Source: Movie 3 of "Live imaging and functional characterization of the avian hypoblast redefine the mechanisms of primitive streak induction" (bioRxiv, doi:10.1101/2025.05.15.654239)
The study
The authors image early quail embryos cultured outside the egg, and use tissue-flow measurements, grafts and ablations to study the hypoblast (the extra-embryonic layer under the epiblast), its movement and its role in primitive streak formation.

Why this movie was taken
It is part of comparing the motion of the two layers. A transgenic quail embryo expressing the green-to-red photoconvertible protein mEOS2 had 16 square regions (150 × 150 µm each) photoconverted at 2 h after laying; cells of both layers were converted in each square. The embryo was imaged from its hypoblast and epiblast sides just after conversion and 6 h later, and the epiblast was also filmed between 2 h and 8 h to check development. Display colours: photoconverted epiblast cells green, hypoblast cells magenta, overlap white; grey is transmitted light, used to align the two views. Printed labels give the layer and time (2h in the first frame, 8h in the last). The movie may switch between views rather than being one continuous recording. 10× objective; scale bar 1000 µm.

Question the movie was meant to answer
How do the positions and shapes of the marked patches in the epiblast and hypoblast compare over 6 h?

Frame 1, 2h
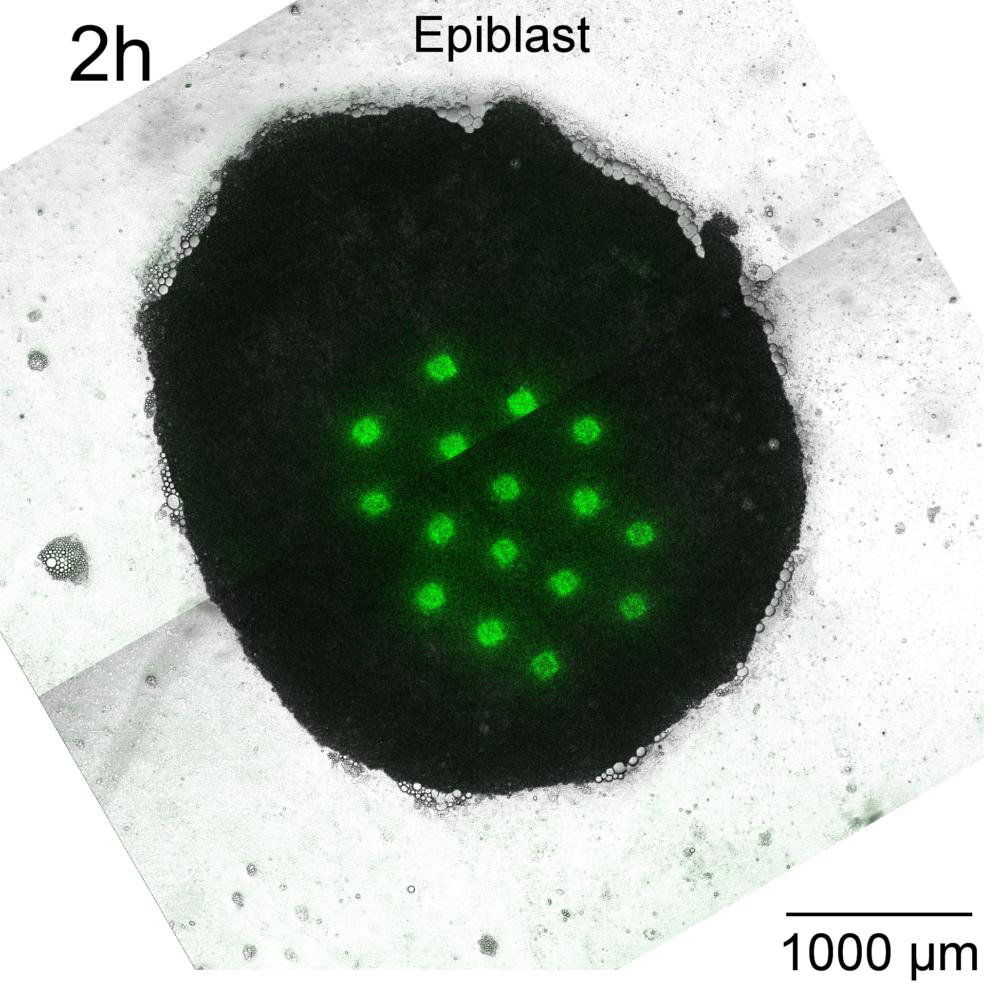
The quail blastoderm, shortly after laying, is a disc of two stacked layers. The epiblast is an epithelium that will form the embryo proper. Beneath it lies the hypoblast, an extra-embryonic layer whose signals influence where the primitive streak forms. In birds at about this stage it is not yet a continuous sheet but loose islands of cells, denser posteriorly, that later fuse into one [PMC7511600]. In chick and quail, epiblast cells converge toward the posterior midline and extend along it in large counter-rotating "polonaise" flows, with actomyosin contraction and cell intercalation contributing, while the hypoblast is classically described as spreading anteriorly. Whether the hypoblast moves independently, or is carried by the epiblast through contact between the layers, is the issue here. Photoconverted mEOS2 is a permanent change in protein already made, so it marks cells of both layers at the same positions, and any later mismatch reports slip between them.

At 2 h the epiblast shows no sign of having deformed its marks. All 16 patches are compact, about 160 µm across, and still in rows of three, five, five and three within the disc. The surrounding margin is intact and roughly oval, about 3.6 mm across. The tissue blocks transmitted light, probably because its cells are full of yolk, so the absence of a visible streak is weak evidence that none is present. Only the epiblast view is shown, so the hypoblast's starting positions cannot yet be compared.

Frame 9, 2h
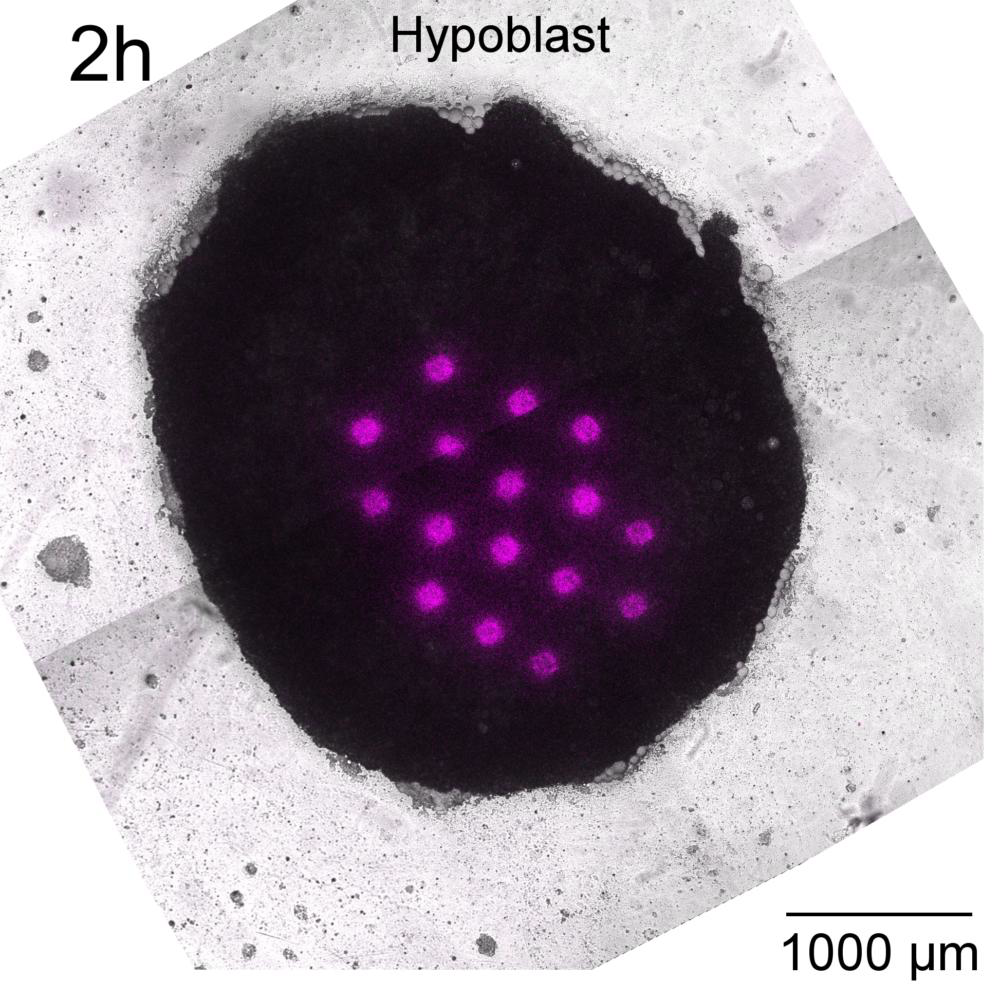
The hypoblast starts in register with the epiblast. This is the same embryo at the same time, now imaged from its lower face, so the switch shows a second layer rather than movement. All 16 hypoblast patches lie within about 25 µm of their epiblast partners, most within about 12 µm and far less than a patch width, and are similarly compact. Conversion therefore seems to have marked both layers as stacked columns of cells. The small offsets probably come from aligning the two views, though slight slip before imaging is possible.

Many patches even share the same fine speckle in both views. Two different cell layers need not do that, so each view probably also collects light from the opposite layer. The match alone therefore does not prove that each signal comes from only one layer.

This gives the zero-slip reference. If the hypoblast is carried by the epiblast, paired patches should move and stretch together; if it migrates independently, they should separate.

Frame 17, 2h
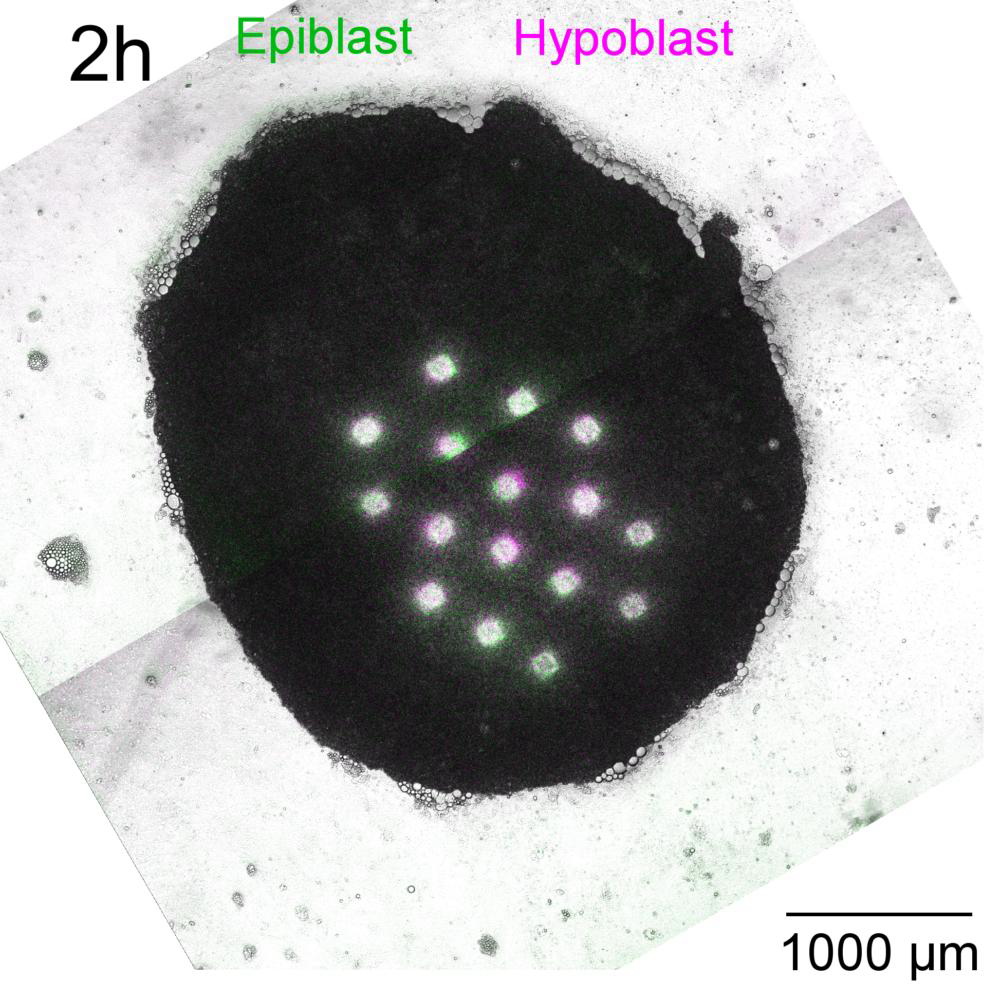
The two layers are still in register. This overlay merges the two 2 h views, so no developmental time has passed and neither tissue has moved. All 16 epiblast patches coincide with their hypoblast partners over most of their area, as the separate views already showed. Because light can pass from one layer into the other view, the overlay adds convenience rather than independent proof of zero slip.

The remaining fringes are only a small fraction of a patch wide, and which layer predominates in them varies from patch to patch. An early sliding of the whole hypoblast sheet should instead offset every pair in a similar direction. The fringes more likely reflect differences in brightness, focus and alignment between the two views. The two most lopsided pairs, offset by about 15-25 µm in different directions, lie on and beside an image-stitching seam, so their mismatch should not be read as local shear.

The overlap cannot show whether the layers adhere to each other. Only later separation, or shared displacement and stretching, can test that.

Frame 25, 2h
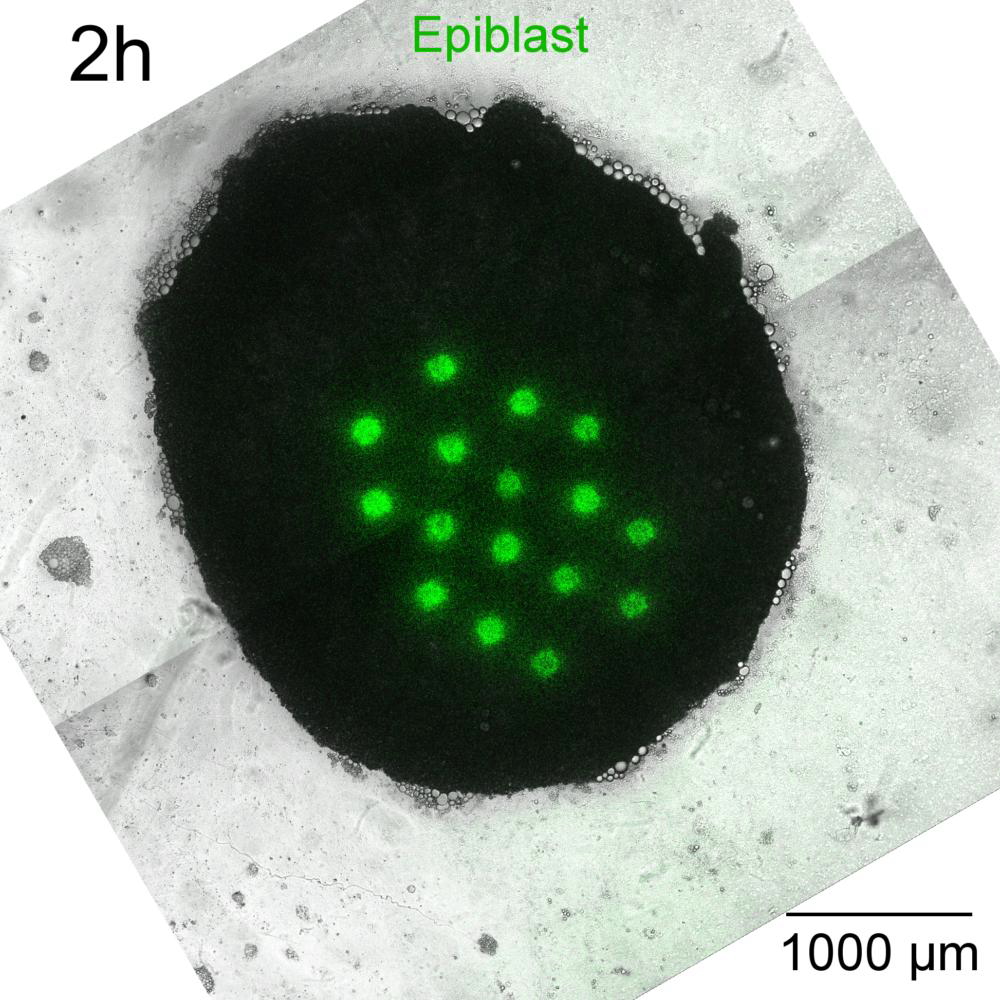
The epiblast has not changed: the clock still reads 2 h and the view has only switched back from the overlay to the epiblast alone, probably as the starting point for its time-lapse. All 16 patches keep the positions seen before, so this is a baseline and says nothing yet about flow speed or coupling between the layers.

The epiblast patch at the stitching seam in the overlay is whole and compact here. That strengthens the earlier reading that its lopsided overlap came from joining images, not from local shear between epiblast and hypoblast.

Neighbouring marks already differ in spacing, from roughly 350 to 480 µm, so later convergence or extension of the epiblast should be judged from each patch's own starting position and shape. If polonaise flows develop, neighbouring patches should move along curved paths and stretch by differing amounts.

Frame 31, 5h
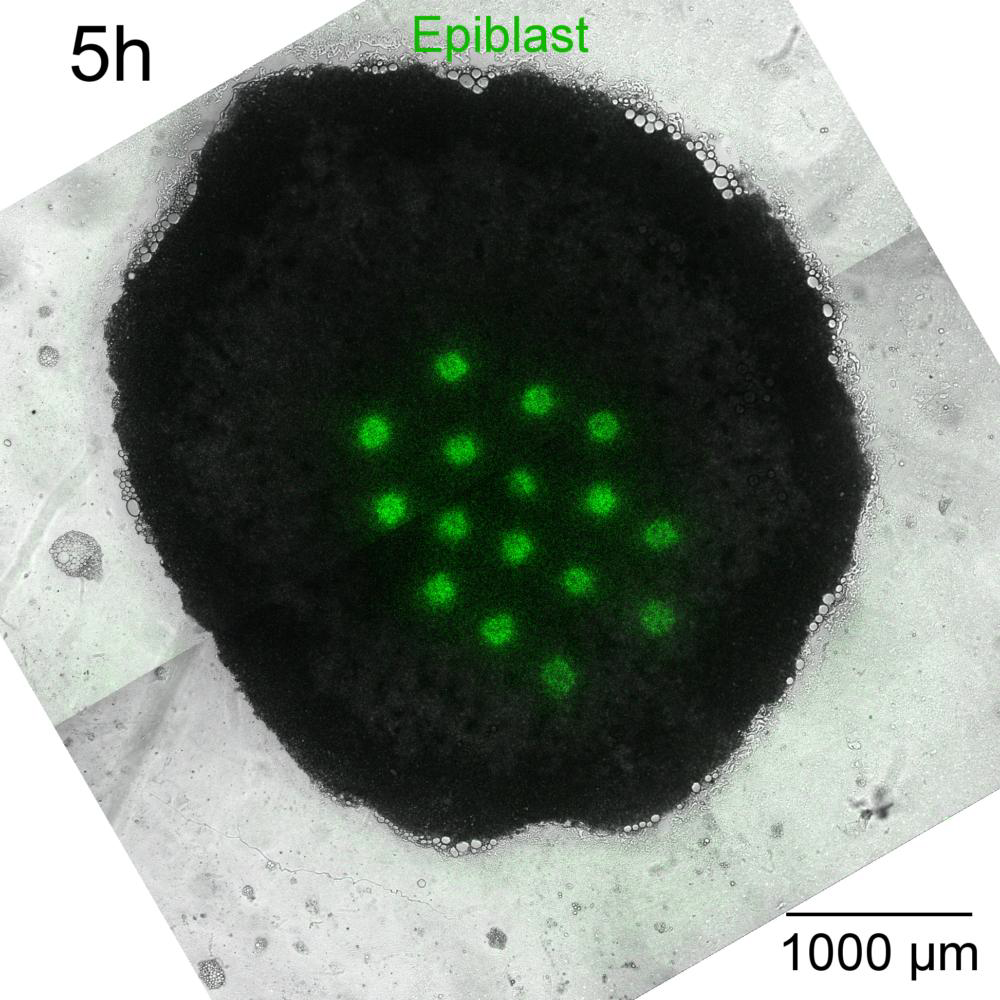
The blastoderm is expanding by epiboly, growing from about 3.6 to 4.1 mm across between 2 h and 5 h. The advance speeds up: the disc widens by under 0.1 mm in the first hour and about 0.2 mm in the last. In other avian embryos, only a narrow band of edge cells crawls outward on the vitelline membrane, putting the tissue behind it under tension [PMC9490332], while cells further in divide. That probably explains the advancing margin here, although the cells are not resolved.

The marked central epiblast deforms much less and unevenly. Most of the patches' shared displacement is drift, since background debris shifts by a similar amount, and most patches keep their neighbours and spacing. The two patches nearest the closest margin are exceptions: mainly after 3 h they move outward by about 100-120 µm, separate from inner neighbours by about 13-20%, and become about 30% larger and slightly dimmer, as expected if their cells spread or disperse. Across the grid, a few gaps shorten slightly.

The tissue just outside the marked area is becoming mottled and slightly more translucent inside a dark rim, probably as extra-embryonic tissue thins, while the marked centre stays dark. Neither clear polonaise vortices nor a streak is visible, and without hypoblast data, coupling remains untested.

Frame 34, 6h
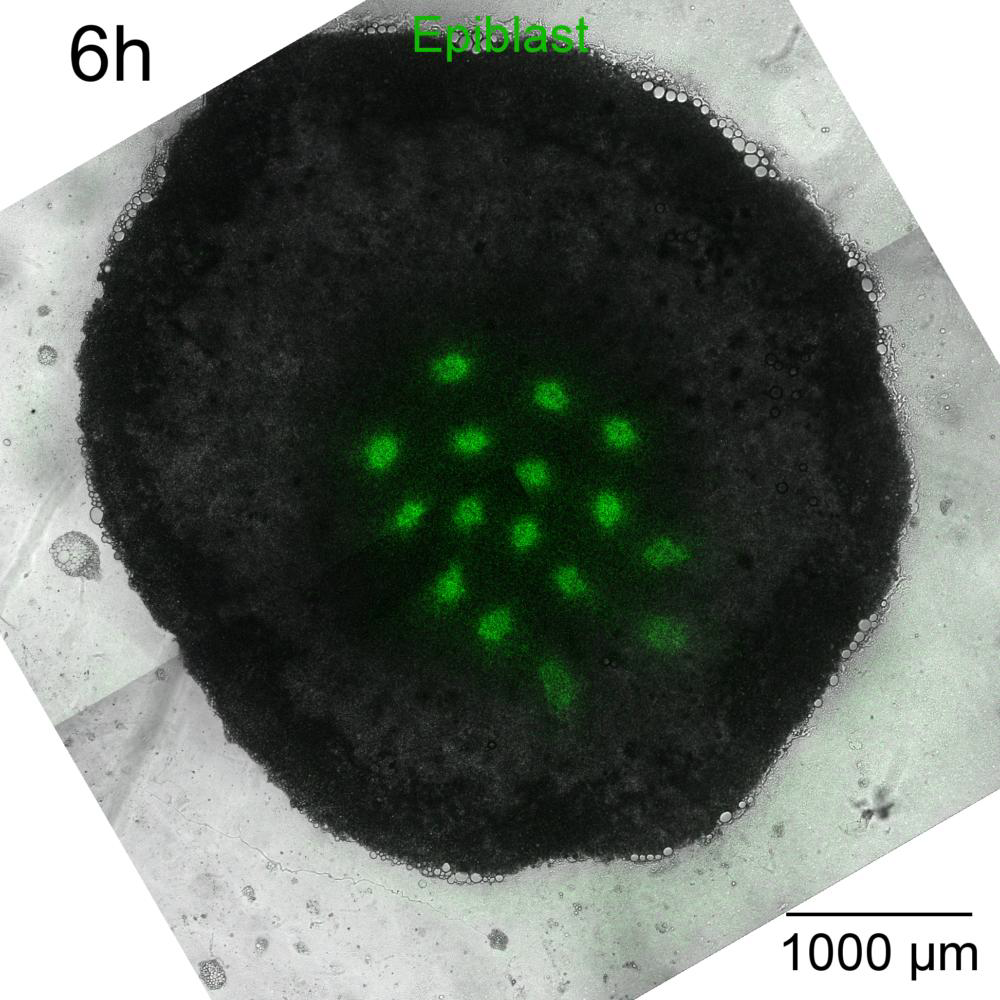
The epiblast has now begun organised polonaise-like flow, which was not clear at 5 h. With background debris stationary, four inner patches move 70-110 µm together, while flanking patches on both sides travel the opposite way and those between them turn inward. These paths outline two counter-rotating loops, and the motion strengthens toward 6 h. Their shared direction suggests that anterior lies along the inner stream and posterior toward the three dim patches nearest the margin.

Across the inferred posterior midline, some pairs close by about 10-13%, while nearby spacing along it grows by about 10-20%. This is convergence and extension, probably through actomyosin-driven intercalation, although single cells are not resolved.

The dim patches instead move outward and elongate toward the margin, so tissue diverges there. They probably lie in or near extra-embryonic epiblast pulled by epiboly, as the disc expands to about 4.5 mm. No streak is distinguishable, and hypoblast coupling remains untested.

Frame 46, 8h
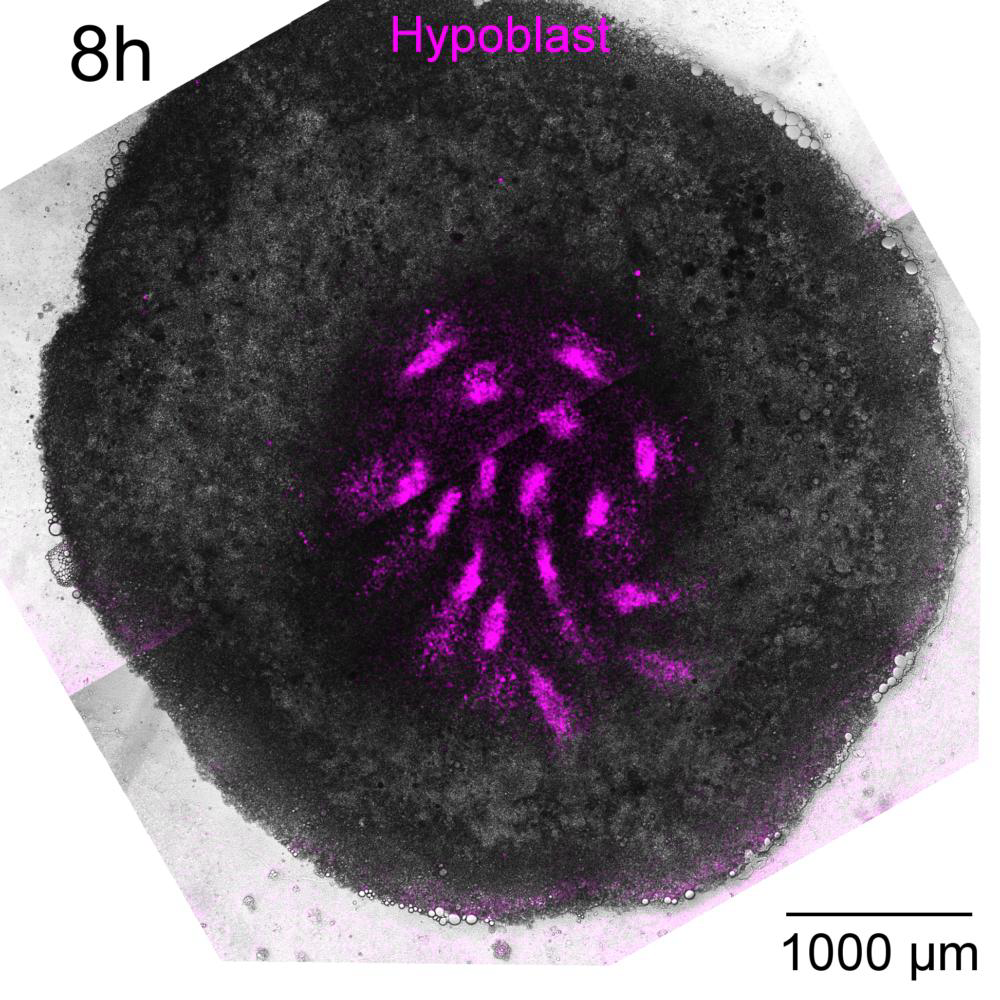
By 8 h the epiblast flow has strengthened greatly. Since 6 h the midline patches have advanced roughly 200-260 µm anteriorly and diverge at the front, while flanking patches have moved posteriorly. Since 2 h, gaps across the posterior midline have closed by about 30% while spacing along the axis has grown by roughly 25-60%, consistent with intercalation.

The hypoblast, now seen again from below, shows two kinds of signal. Bright cores lie within about 40 µm of nearly all epiblast patches, mostly with the same elongation. Several share the epiblast's fine speckle, so epiblast light leaking through probably contributes and the cores alone do not prove shared movement. In four midline or anterior positions the core lacks that speckle and in some differs in shape, so it is more likely genuine hypoblast; these cores sit far anterior of their 2 h positions, which suggests that the hypoblast there has travelled with the epiblast.

Speckled hypoblast clouds also extend beyond many cores, anteriorly in front and outward or posteriorly behind, and are much weaker in the epiblast view. Some hypoblast cells have therefore separated from their epiblast partners, so any carriage is incomplete.

The disc is now about 4.9 mm across, and its translucent ring, now much clearer, surrounds the darker converging centre.

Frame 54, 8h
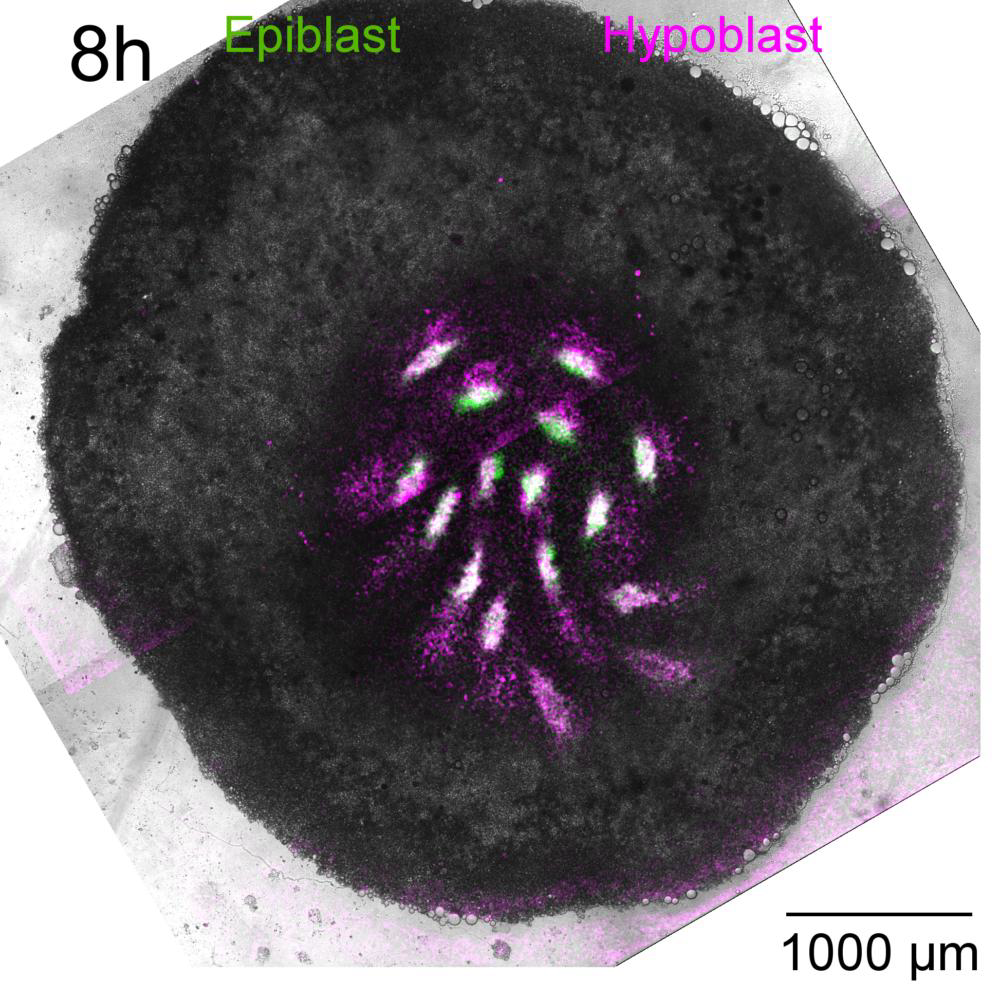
No developmental time has passed, but merging the 8 h views shows that the two layers share part of their motion and have also slipped apart. White cores mark where epiblast and hypoblast signals coincide in nearly every patch, though leaking light may inflate that overlap. Hypoblast-only clouds, the safer marks of that layer, are centred roughly 100-400 µm from their probable epiblast partners, and thin epiblast-only fringes lie mainly on the inner side of several anterior patches.

The clouds suggest shared flow in front: they lie about 400-500 µm anterior of the 2 h marks where the epiblast moved about 300-370 µm, so this hypoblast advanced in the same direction and slightly further. Behind, clouds lie about 200-280 µm posterior of their 2 h sites while the epiblast marks turned inward or hardly moved. Across the posterior midline, the epiblast gap shrank from about 740 to 440 µm, but the flanking clouds are still about 740 µm apart.

Simple lag would leave posterior clouds at their starting sites, and uniform forward migration would offset every pair the same way. The hypoblast has more likely been partly carried while also spreading as an expanding layer, escaping much of the posterior convergence. Cloud centres leave out hypoblast hidden under the cores, so they probably overstate the slip, and the overlap does not establish adhesion.

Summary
The quail blastoderm combines marginal expansion, epiblast flow and hypoblast movement that is partly shared with the epiblast. At 2 h, photoconverted mEOS2 marked both layers at nearly the same 16 sites. From 2 to 5 h the disc grew at an increasing rate, by epiboly, while the central marks deformed little. By 6 h the epiblast had begun two counter-rotating, polonaise-like flows: midline patches moved anteriorly, flanking patches moved posteriorly, and posterior patches converged. In chick, actomyosin-driven intercalation contributes to such flows; single cells were not resolved here. The three posterior patches nearest the margin moved outward instead, probably because they lie in or near extra-embryonic tissue.

By 8 h the disc was about 4.9 mm across and most epiblast patches were elongated but still compact. The hypoblast view added diffuse clouds beyond the cores that coincide with epiblast patches. In front, these clouds had advanced with the epiblast and slightly further; behind, they lay posterior of their starting sites. The hypoblast is therefore probably partly carried by the epiblast while also spreading. No clear streak was seen, so the movie does not link these motions to streak formation.

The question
The movie answers this partly. At 2 h the paired patches have nearly the same position and shape (2 h overlay). At 8 h epiblast patches are mostly sharp, displaced and elongated along the flow, whereas hypoblast signal combines overlapping cores with speckled clouds centred about 100-400 µm away, anteriorly in front and outward or posteriorly behind (8 h overlay). The layers therefore share direction in the anterior midline but no longer match, and the hypoblast marks are broader. Across the posterior midline the epiblast gap closed from about 740 to 440 µm, while the clouds did not close. How much hypoblast lies hidden in the cores is unclear, because the two views share light. Hypoblast paths between 2 h and 8 h were not filmed, and cause was not tested here. In companion movies of the same study, individually tracked hypoblast cells move mostly with the epiblast, and a filter placed between the layers abolishes most of the hypoblast's elongation. Those support carriage through contact between the layers.

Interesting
1. Hypoblast marks scatter while epiblast marks stay cohesive. Avian hypoblast begins as loose islands that later fuse [PMC7511600], so marked cells may disperse before the sheet forms, crawl, or spread as it expands. I am fairly confident of the scatter, less of its cause. Labelling hypoblast alone and tracking single cells at high magnification from 2 h would separate these.

2. Disc expansion is evident by 5 h, before clear vortices at 6 h, and both then run together. Edge-driven epiboly and internal flow may be separately controlled, although slow early flow could have been missed. I am moderately confident. Detaching the margin, or inhibiting myosin locally in the posterior epiblast, would test whether either persists alone.

3. Neighbouring posterior patches part: inner ones converge while those nearer the margin elongate outward, and one gap between them doubles. In chick, the vortices are contained within the embryonic epiblast while the surrounding area opaca expands radially [PMC7511600], so a mechanical boundary may lie between these patches. The divergence is clear; the boundary is a guess. Staining for phosphorylated myosin and laser cuts between the patches, measuring recoil, would test it.

